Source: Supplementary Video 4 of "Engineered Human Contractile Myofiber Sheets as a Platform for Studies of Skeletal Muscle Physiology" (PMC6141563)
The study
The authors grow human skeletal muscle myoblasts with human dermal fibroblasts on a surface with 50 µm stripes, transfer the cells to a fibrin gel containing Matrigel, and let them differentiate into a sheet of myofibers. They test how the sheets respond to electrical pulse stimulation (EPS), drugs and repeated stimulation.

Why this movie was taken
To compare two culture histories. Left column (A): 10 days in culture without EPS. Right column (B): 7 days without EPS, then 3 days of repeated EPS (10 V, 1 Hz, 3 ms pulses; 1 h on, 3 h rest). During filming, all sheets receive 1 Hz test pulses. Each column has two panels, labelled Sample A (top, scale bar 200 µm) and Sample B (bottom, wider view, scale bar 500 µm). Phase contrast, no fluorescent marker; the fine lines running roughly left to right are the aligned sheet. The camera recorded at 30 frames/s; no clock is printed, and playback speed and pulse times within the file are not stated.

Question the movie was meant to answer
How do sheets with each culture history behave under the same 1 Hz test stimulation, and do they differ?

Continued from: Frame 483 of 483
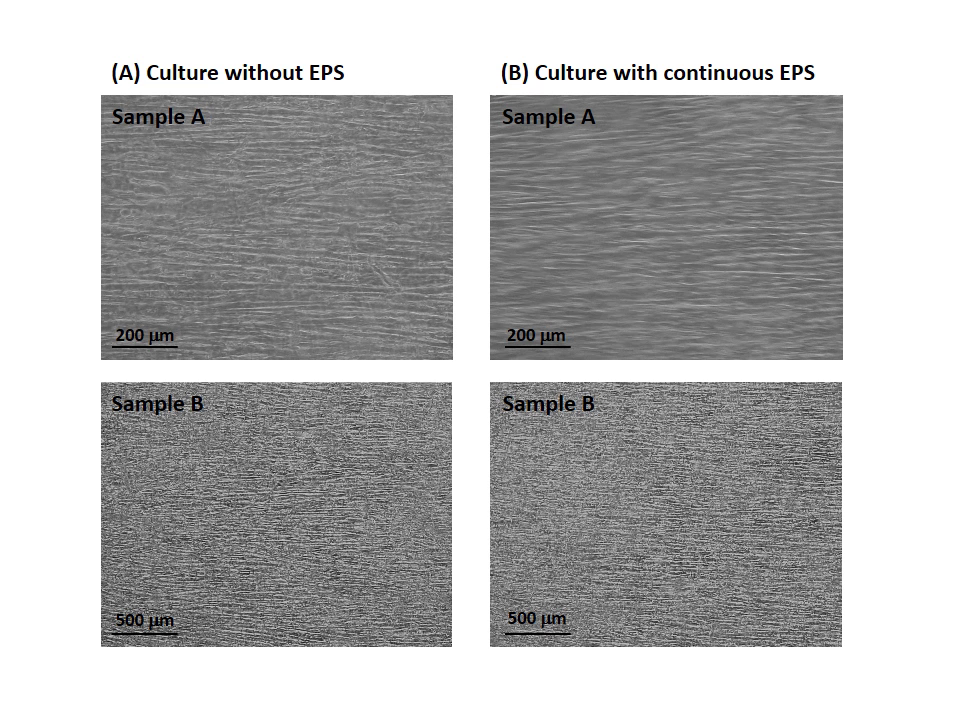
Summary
These sheets are aligned human myofibers, with fibroblasts, in a soft fibrin-Matrigel gel. In skeletal muscle generally, each pulse releases sarcoplasmic reticulum calcium, myosin shortens the sarcomeres, and SERCA then clears the calcium. In this study's ryanodine recording (Supplementary Video 3), a different sheet loses its 1 Hz twitch within about three minutes, supporting ryanodine-receptor calcium release as the driver.

All four sheets twitch, paced and unpaced, once every 30 frames, or 1 Hz at 30 frames/s. In the closer views, the paced sheet is contracted at frame 1, recoils by frame 16, rests at frame 23 and pulls again from frame 27; the unpaced sheet runs the same cycle about three frames earlier. The unpaced wider sheet pulls at frames 2 and 32, the paced wider sheet at frame 23. Pulls take about three frames and recoil about six to fifteen, with no summation.

The clips are short and looped: three restart at frames 183 and 365, and the paced wider one at frames 174 and 347. The movie therefore holds about six independent twitches per sheet. Over these, paced closer travel falls by about 3%, unpaced closer travel by about 7 to 10%, and the wider sheets do not weaken. Fatigue resistance cannot be judged.

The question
Both histories follow the 1 Hz pulses, and they differ in size of movement. In the closer views, paced fibers travel about 130 to 160 µm along their axis and unpaced fibers about 30 to 53 µm (compare frames 23 and 31). In the wider views, paced fibers travel up to about 100 µm at one end, with a sideways swing of about 90 µm, and unpaced fibers up to 30 µm, with about 17 µm sideways. Part of this is the whole gel being towed. Shortening within the field, judged from how travel falls from one end to the other, is roughly 4.5% against 3% in the closer pair and 3% against 1% in the wider pair. The paced sheets thus move and shorten more in both pairs, the direction expected if repeated EPS improved contractility; in another human engineered muscle, chronic stimulation raised 1 Hz twitch force (PMC11464147). Two samples per history, unknown distance from anchorage and unmeasured force cannot prove that pacing caused the difference.

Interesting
1. The closer paced sheet travels about three to four times further than the unpaced one but shortens locally only about one and a half times as much. Stronger fibers outside the field, a softer gel or looser anchorage could each add travel without stronger sarcomeres here. I am confident of the travel, and moderately confident of the strain. Whole-sheet strain maps and force on calibrated posts would separate these.

2. Every sheet pulls faster than it recoils, and recoil time does not sort by culture history. Slow calcium removal, slow myosin isoforms or viscous gel could each explain the asymmetry. I am confident of the asymmetry, but its cause is a guess. Calcium imaging alongside force, isoform staining, and partial SERCA inhibition would separate these.

3. Three sheets swing noticeably across their fibers as well as along them, and in the paced wider sheet the sideways swing peaks about four frames after the axial pull. Off-axis anchorage or a gel that lifts and sways could produce this. I am confident of the movement and unsure why. Filming the gel edges, focal series during twitches, and beads in the gel would distinguish these.

